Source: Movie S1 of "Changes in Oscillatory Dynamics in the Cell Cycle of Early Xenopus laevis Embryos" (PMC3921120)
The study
The authors follow the first divisions of intact frog embryos, measure the regulators of the mitotic kinase Cdk1, and use drugs and a mathematical model to ask how the timing of the cycles is controlled.

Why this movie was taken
It is part of a test of what drugs given only during the first cell cycle do to later development. PD0166285 inhibits Wee1 and Myt1, kinases that inhibit Cdk1; cycloheximide blocks protein synthesis, including that of cyclin. After the first cycle the drugs were washed out and all embryos were placed in the same dish. Upper left: DMSO control. Upper right: 30 µM PD0166285. Lower left: cycloheximide alone (caption 0.25 µg/µl; main text 0.25 µg/mL). Lower right: PD0166285 plus cycloheximide. Whole embryos under a stereoscope, no fluorescent marker. The movie runs from 2.5 to 10.5 h after fertilization, roughly 1 min per frame if evenly spaced; 23° is given for the related figure snapshots. No clock or scale bar.

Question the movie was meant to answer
How do embryos in the four groups divide and develop over these hours, and do the groups differ?

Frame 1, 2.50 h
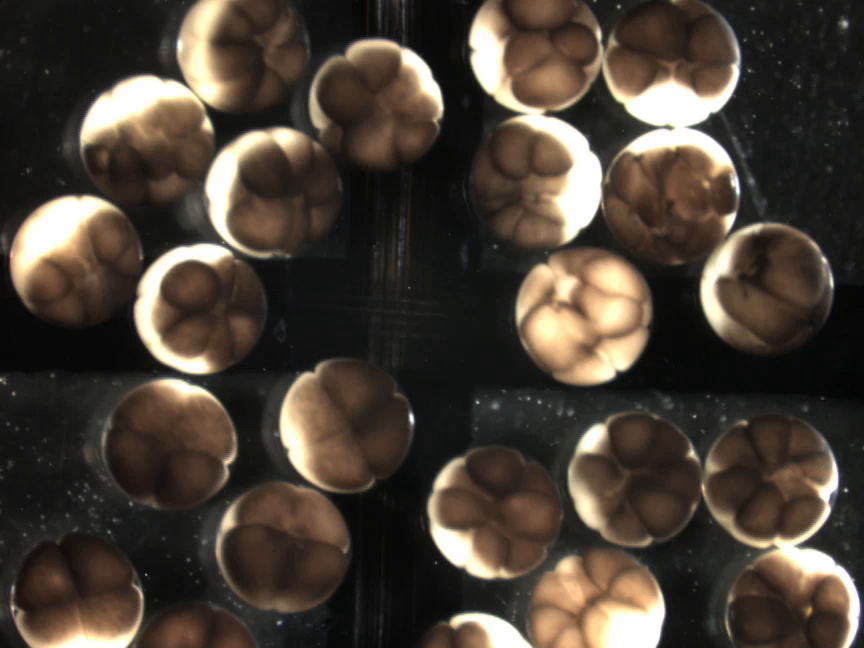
Each early frog embryo is a large, yolky cell being partitioned without growth, with its pigmented animal half cleaving ahead of the pale, yolk-rich vegetal half. Newly made cyclin activates Cdk1 to drive mitosis, then cyclin is destroyed and a furrow follows. From other work, the first cycle is long (about 85 min) because Wee1 and Myt1 hold Cdk1 inhibited, whereas the next cycles run at roughly 25–30 min with little such restraint. PD0166285 should therefore hasten first mitosis, while partial cycloheximide should slow cyclin build-up and delay it; together they may offset each other. With the drugs now washed out, the movie asks whether that altered first cycle has lasting consequences.

The groups already differ. Control embryos are at about the 16-cell stage, with rings of rounded animal blastomeres. Most cycloheximide embryos show only four large animal blastomeres around the pole, probably the 8-cell stage with the vegetal tier hidden beneath, fitting a delay inherited from the first cycle. PD0166285 embryos are varied: some cleave fairly regularly, but one has crowded, uneven furrows and another shows a ragged pigmented patch beside an irregular furrow, suggesting faulty cleavage, perhaps from premature mitosis. The double-treated embryos form orderly rosettes of about eight animal blastomeres, close to control and consistent with compensation, though one frame cannot reveal division rates.

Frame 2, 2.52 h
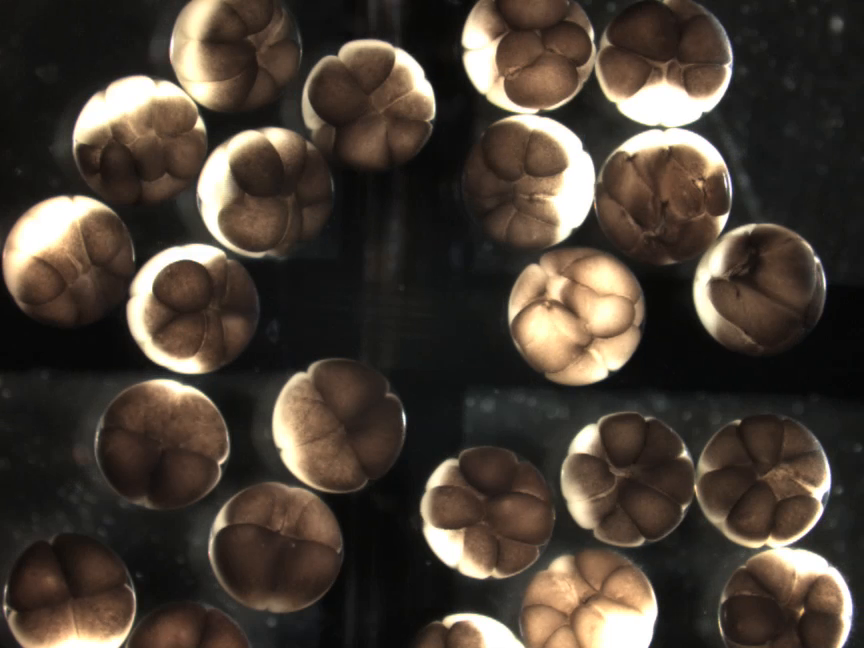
No embryo clearly completes a division in this interval. That is expected, because about a minute is only a small part of a 25–30 min cleavage cycle, and the blastomere patterns in all four groups persist. The embryos shift together and come into better focus, so furrows that look crisper cannot be taken as newly ingressing.

The sharper view does support the earlier staging: cycloheximide embryos still have few, large blastomeres, while double-treated embryos keep regular rosettes like the controls. It also strengthens the case for faulty cleavage in two PD0166285 embryos. One has its animal surface split into unequal, angular pieces, and the other has puckered pigment beside a furrow while much of its surface remains undivided. Astral microtubules normally position the furrow, so mitosis begun before the asters and chromosomes were ready could misplace it. Polyspermy or a poor-quality egg could look similar, and the group's more regular embryos show that the defect is not uniform.

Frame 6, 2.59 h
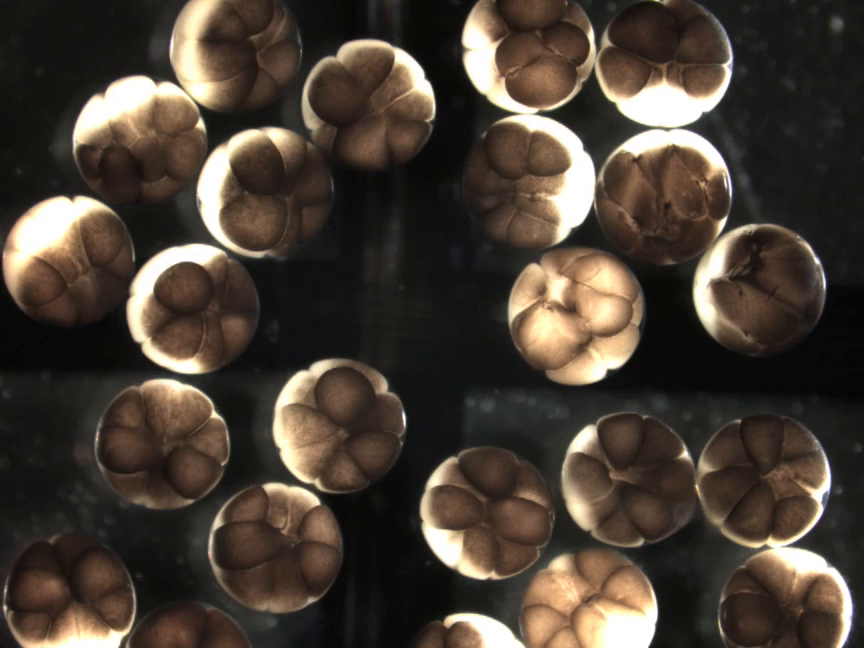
The cycloheximide embryos carry out their delayed cleavage together. In the four that can be followed, furrows running out from the animal pole split each of the four large animal blastomeres into two wedges within about four minutes. Vertical furrows of this kind mark the fourth cleavage, from 8 to 16 cells, because in frogs the third cleavage is horizontal. Furrows are already faint in some blastomeres, then cut the darker ones, so sister cells are slightly out of step. Each furrow probably marks cyclin destruction and Cdk1 inactivation, which let the actomyosin ring contract where the asters meet. Near-simultaneous division suggests that the treated embryos share a similar lag, and that the cycle is running after washout.

Control and double-treated embryos keep their blastomere patterns, so they are probably between cleavages, having reached this stage earlier. The cycloheximide group therefore trails by less than a full cycle.

The two faulty PD0166285 embryos change differently: pigment puckers spread in one and its surface relief flattens, while the other's angular pieces become less distinct. Neither gains clean blastomeres, fitting unstable or incomplete furrows, although egg quality remains an alternative.

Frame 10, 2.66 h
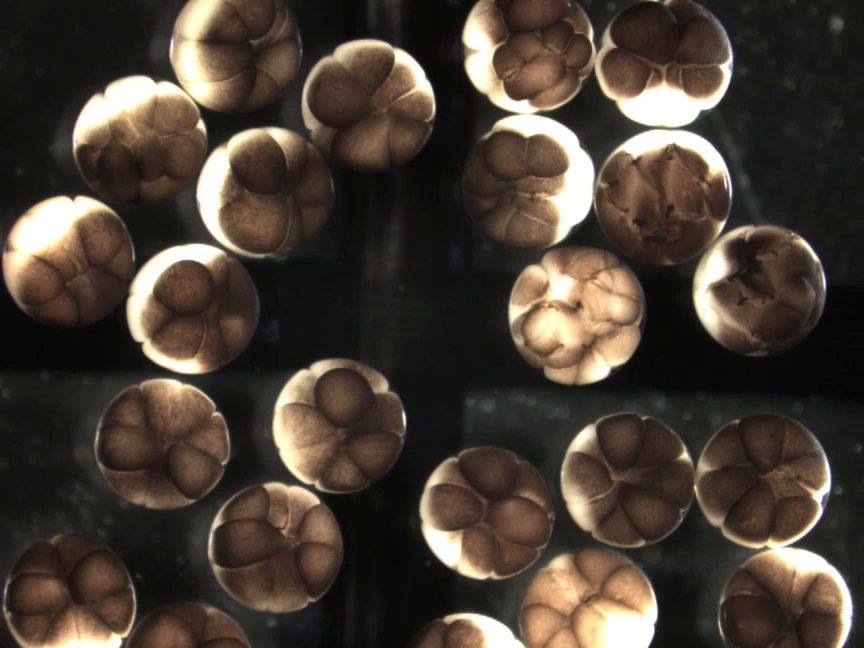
Some PD0166285 embryos are entering their next cleavage while the controls hold their pattern, as expected if a shortened first cycle left them ahead. In one regular embryo, at least two animal blastomeres are cut into smaller, fairly tidy daughters, mostly within the last two minutes. Two other embryos in the group show no comparable division, so the lead is not uniform.

A paler neighbour furrows at about the same time, but its clefts are curved, uneven and pitted with pigment. In the poorly divided embryo, separate dark puckers appear and lengthen across the surface, and its angular neighbour gains a few at its edge. These are probably local contractions of the cortex, perhaps guided by extra or misplaced asters. Their timing beside normal cleavage suggests that the Cdk1 cycle continues although division fails; deterioration of the cortex remains possible.

Double-treated embryos do not cleave, again resembling controls, and the cycloheximide embryos keep their newly separated blastomeres.

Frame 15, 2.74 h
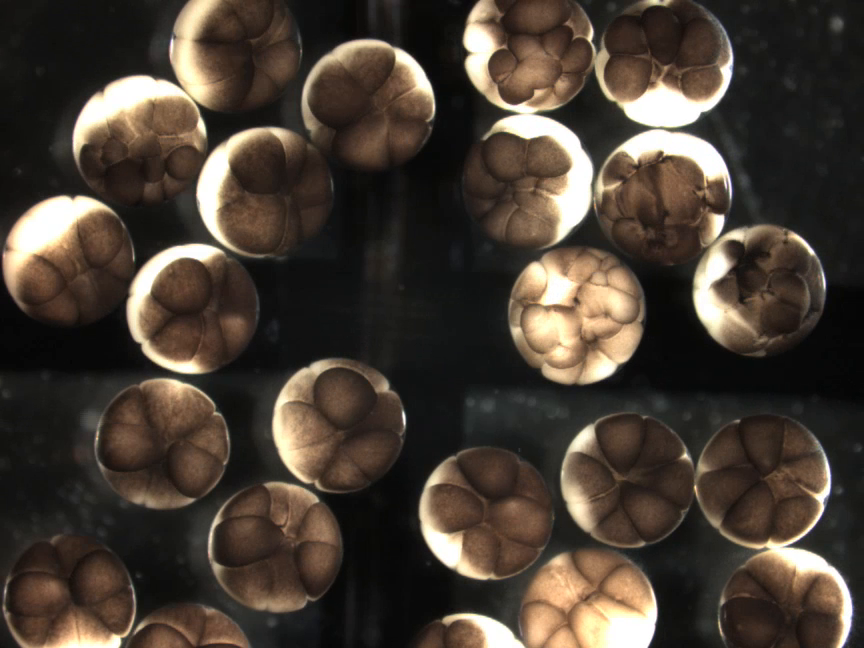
The PD0166285 embryos complete much of a cleavage round, and even the two worst ones now partition some of their cytoplasm. From about 2.71 h, the puckered embryo raises rounded cells beside its dark creases, while its neighbour cuts bulging lobes around its rim but keeps a flat, poorly divided centre. This corrects the earlier view of failed division: at least some puckers were early furrows. Cytokinesis is therefore partial and uneven, as if asters or nuclei were missing from some regions, though a weak cortex could do the same. The pale embryo's lobes also subdivide, and the two regular embryos that had lagged gain new furrows.

One control embryo now cleaves as well, its pigmented blastomeres splitting into smaller, rounded daughters, whereas most other controls show at most faint lines. The PD0166285 lead is thus only several minutes over this fastest control. Double-treated and cycloheximide embryos hold their patterns, so compensation in the double-treated group may be slightly incomplete or lean toward delay.

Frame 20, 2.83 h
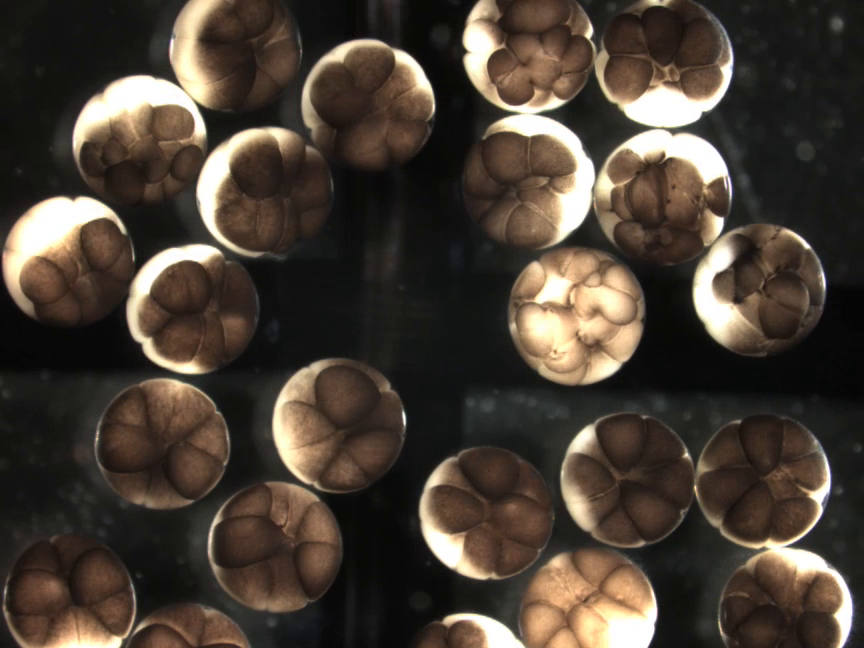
The controls now enter the cleavage round that PD0166285 embryos began roughly 5–10 minutes earlier. In one, a large pigmented blastomere and its neighbours split into rounded daughters. In at least two others, furrows sharpen across blastomeres that had shown only faint lines. This probably marks Cdk1 switching off at mitotic exit, allowing the contractile ring to work. Not all control blastomeres finish together.

One double-treated embryo also cleaves, its large dark blastomere giving way to smaller lobes, while the rest keep their rosettes. This group is thus close to the controls but slightly later, supporting near-compensation. The cycloheximide embryos do not cleave, as expected after their recent division.

The regular PD0166285 embryos hold their new daughters. In the two worst embryos, existing lobes round up: one develops swollen domes beside a dark central crease, and the other smooths around its puckers. The central crease therefore looks like a partial furrow, though a surface view cannot show whether it cuts through.

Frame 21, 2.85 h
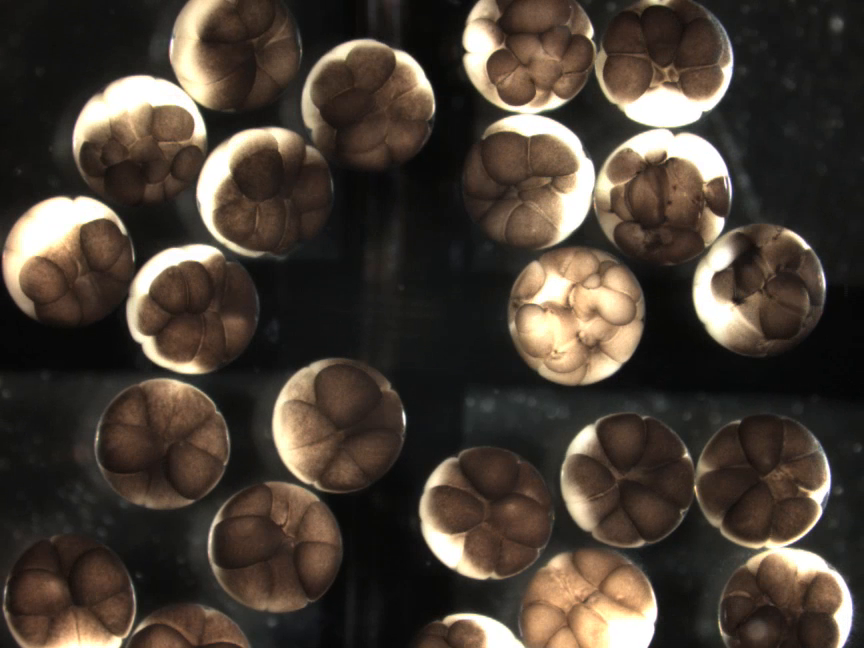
The control embryos press on with their cleavage round, and within about a minute faint furrows become real partitions. In one control, the dark animal blastomere that carried only a shallow line is now cut into two rounded halves. In the neighbouring control, the furrow across a lower blastomere deepens into a sharp groove, and a third control gains a curved crease across a large blastomere. The contractile ring is probably drawing the cortex inward quickly once Cdk1 activity has fallen. The thin pale line in the deepening groove may be new, unpigmented membrane, which in other work is added behind the furrow, although lighting of the groove could look similar.

The largest dark blastomere of that neighbouring control still shows no furrow, so cells within one embryo remain minutes apart.

PD0166285, cycloheximide and most double-treated embryos hold their patterns. The double-treated group therefore still trails the controls slightly.

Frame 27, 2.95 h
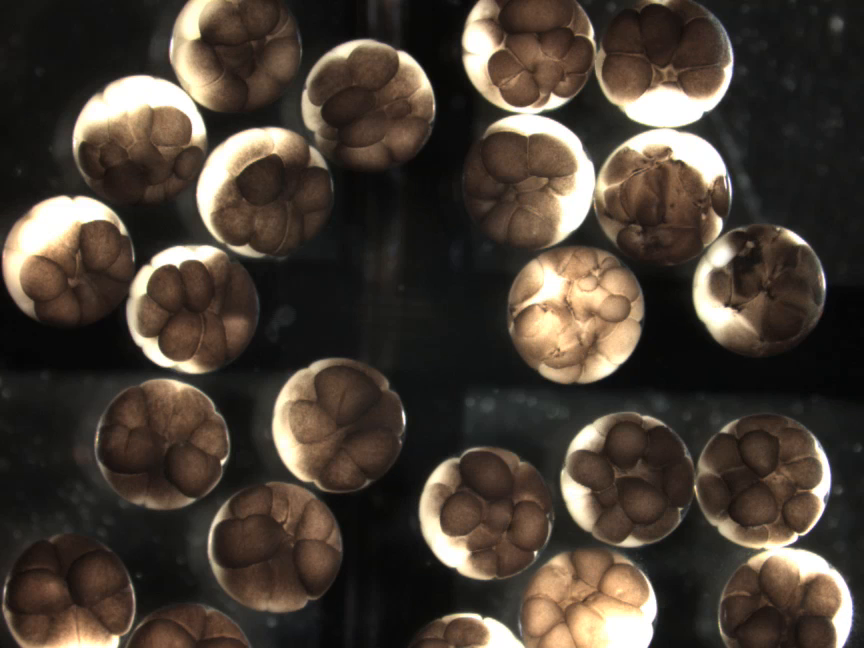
The remaining double-treated embryos now follow the one that had already cleaved, a few minutes after most controls. New furrows cut large animal blastomeres in two more at about 2.88 h, another follows within four minutes, and wedge-shaped cells become rounded inner daughters with smaller cells around them: the horizontal fifth cleavage, from about 16 to 32 cells. This orderly division supports near-compensation with a slight delay: weaker Cdk1 inhibition probably offset most, but not all, of the slower cyclin build-up in the first cycle.

The controls largely complete the round, including large dark blastomeres that had lagged. Faint lines and a notch in some cycloheximide blastomeres suggest their next furrows are starting, roughly 23 minutes after the last. That is close to a normal cycle after washout, so most of the lag is probably inherited, but one interval cannot exclude slightly slow cycling.

In the pale PD0166285 embryo, an elongated lobe pinches off a small round cell, so irregular cytokinesis continues. The swollen domes of the creased embryo flatten, probably because cortical tension relaxes, though regressing furrows could look similar.

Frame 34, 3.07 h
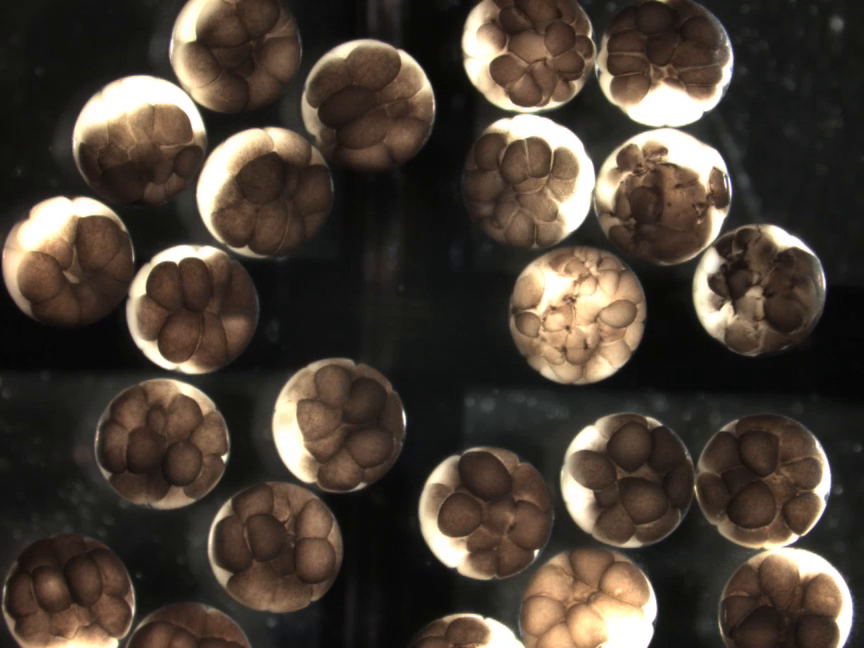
The PD0166285 embryos start another cleavage round while the controls, which finished the previous one only minutes ago, hold their pattern. Thin lines cross blastomeres of one regular embryo by about 3.02 h and become rounded daughters within two minutes; a second divides alongside it and the third follows at the end. In the two best-timed embryos, about 22–24 minutes separate these furrows from their last, so the cycle is probably running at about normal speed and most of the lead is inherited.

The cycloheximide embryos complete the round begun as faint lines, reaching about 32 cells mostly by 3.02 h. Their blastomeres split tidily about 24 minutes after the last division. They still trail the controls' matching round by about 7 minutes; one interval cannot tell a fixed lag from slightly slower cyclin synthesis. Double-treated embryos hold, like controls.

The faulty PD0166285 embryos divide on this schedule too: the pale one gains small, unequal cells, and a rounded cell emerges within the other's flat centre, much of which stays undivided. The creased embryo bulges into lobes around a pale opening, perhaps unpigmented membrane or torn cortex. The clock evidently keeps time better than cytokinesis.

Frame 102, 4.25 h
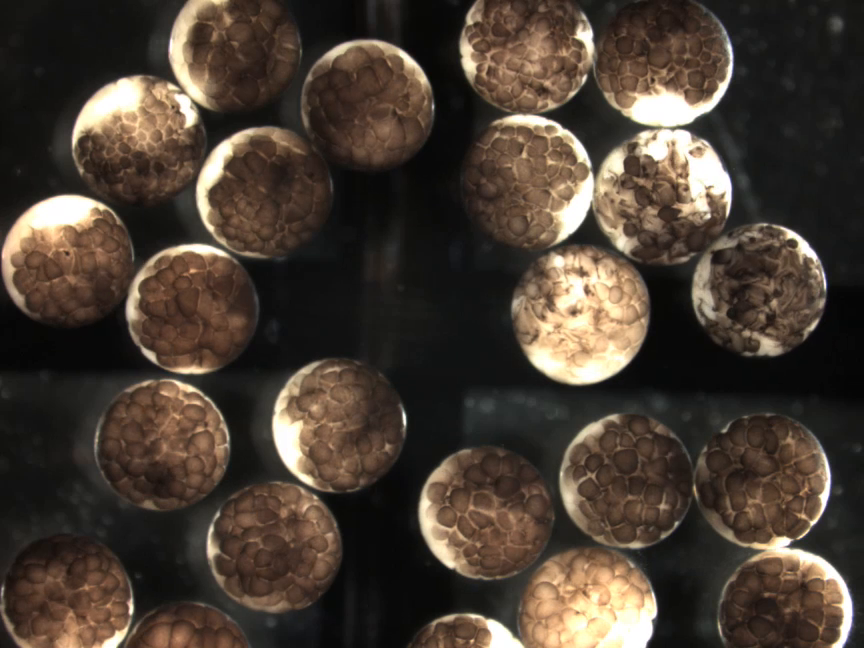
Embryos in all four groups have gone through three more cleavage rounds without growing, turning a few large blastomeres into cobbled sheets of many small ones. The furrows come in sharp, synchronous bursts, as expected if Cdk1 rises and falls regularly after washout, but the groups keep slightly different time. Controls divide about every 21 minutes, regular PD0166285 embryos every 20–21, and both cycloheximide-treated groups every 23–24. At the eighth cleavage the PD0166285 lead is about 10–12 minutes, whereas cycloheximide embryos trail by about 13 minutes and double-treated ones by nearly as much. The lag is therefore growing, not only inherited. Incomplete washout is a likely reason, but the groups lie in different parts of the dish and about 1 °C would have a similar effect, since the frog cycle changes about 2.8-fold per 10 °C in other work (PMC12394406). The treated embryos otherwise look as orderly as controls.

The three faulty PD0166285 embryos diverge further. The flat, undivided centre of one has broken into pigmented plates, which split from about 4.09 h into smaller angular pieces, just as its regular neighbour's cells divide and round up. The clock therefore still drives cortical division. Pale gaps and dark streaks between the pieces suggest a fixed supply of pigmented cortex being torn or pulled together, exposing unpigmented membrane or yolky cytoplasm. The creased embryo becomes a dark mosaic, while the pale one has tidy small cells beside a pitted, disordered region. Surface pieces need not be complete, nucleated cells.

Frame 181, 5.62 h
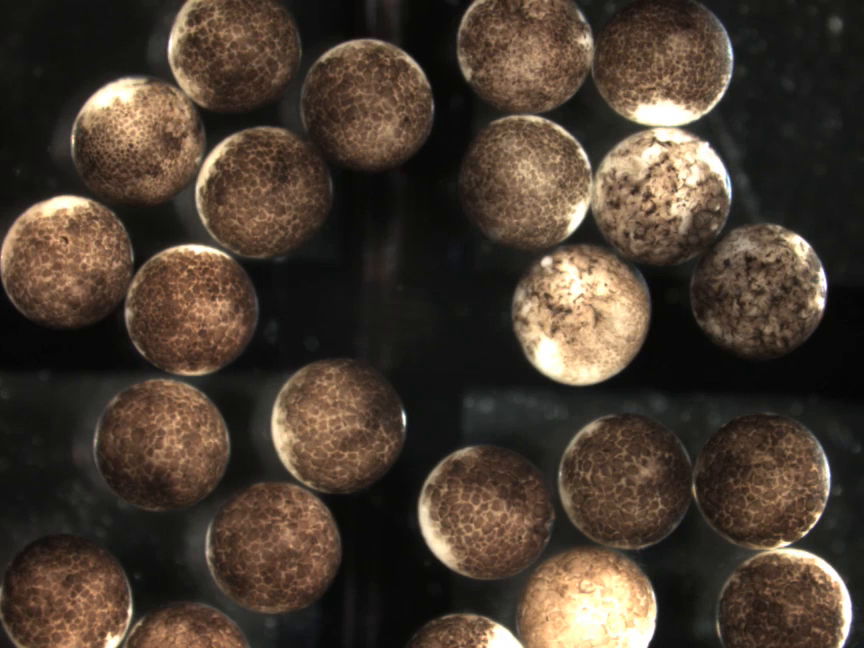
The normally cleaving embryos have become fine-grained blastulae. Controls and regular PD0166285 embryos complete four more rounds without growth in about 80 minutes, but cycloheximide and double-treated embryos complete only three, with their next just starting. Cell width at the surface falls to roughly half or less; four rounds could shrink it more, so some divisions probably place daughters below the surface. Synchronous furrowing continues at about 21 minutes in controls, 20–21 in regular PD0166285 embryos and 23–24 in both cycloheximide-treated groups. At the twelfth cleavage PD0166285 embryos lead controls by about 15 minutes, and both cycloheximide-treated groups trail by about 20. This fits the slightly finer animal cells of the regular PD0166285 embryos and the coarser ones of the treated groups. Sheets remain orderly, so slow cycling has not visibly disrupted cleavage. Loss of the double-treated group's early match to controls shows that compensation applied to the first cycle, not to later pace.

The three faulty PD0166285 embryos remain disorganised. Their large pigmented plates have broken into small mottled patches, and only the pale embryo keeps a fine cell mosaic, on one side. Their pigment loosens into smooth swirls and gathers into dark clumps again and again, every 22–24 minutes, close to the cleavage interval of their neighbours. This is probably cortical relaxation and contraction driven by Cdk1; in other work even anucleate frog eggs contract periodically. The oscillator thus seems to run where cell partitioning fails.

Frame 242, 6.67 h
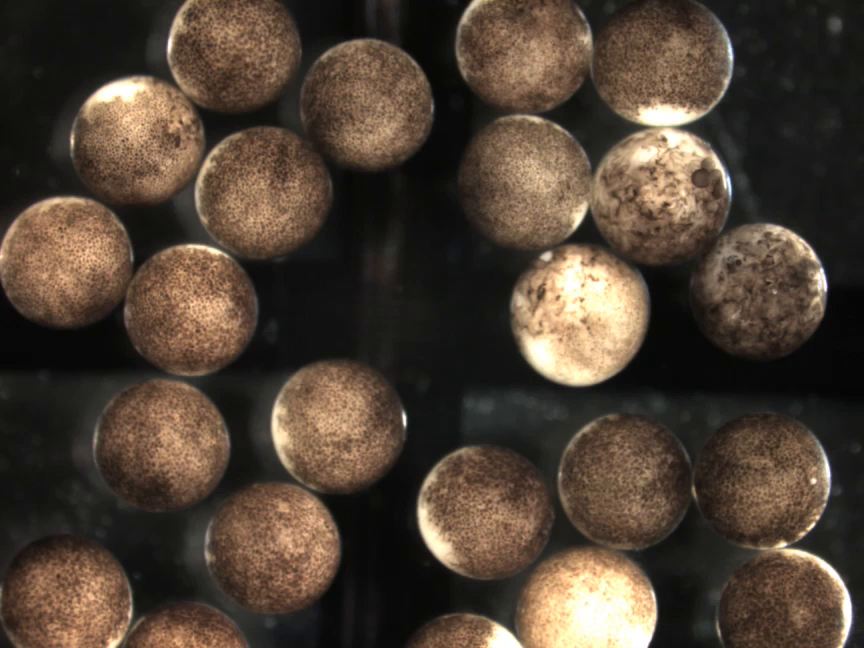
The normally cleaving embryos are still subdividing without growth and are now fine-celled late blastulae. Surface cell width falls by about half. Three more bursts of division pass over this hour, in controls at about 5.74, 6.12 and 6.55 h, but each is weaker or broader than those before. Their spacing stretches from about 21 minutes earlier to about 23 and then 25. These are roughly the thirteenth to fifteenth cleavages, so the stretching comes where other work places the midblastula transition, after twelve fast cycles (PMC2176066), when Cdk1 is inhibited again and cells lose step. The movie reports the slower, less synchronous division but not its molecular cause. Cells now appear as dark spots in pale surrounds, probably because a fixed supply of pigmented cortex is split among ever more cells while unpigmented membrane is added between them.

Cycloheximide and double-treated embryos now nearly match controls in texture, yet still pass each numbered round about 20 minutes later.

The regular PD0166285 embryos remain healthy and fine-grained. The three faulty ones do not recover: their pigment pulsing fades by about 6.2–6.5 h and stays clumped, one gathers smooth, rounded dark bodies near its rim, and the palest loses much of its surface pigment network, probably reflecting failing cortical organisation.

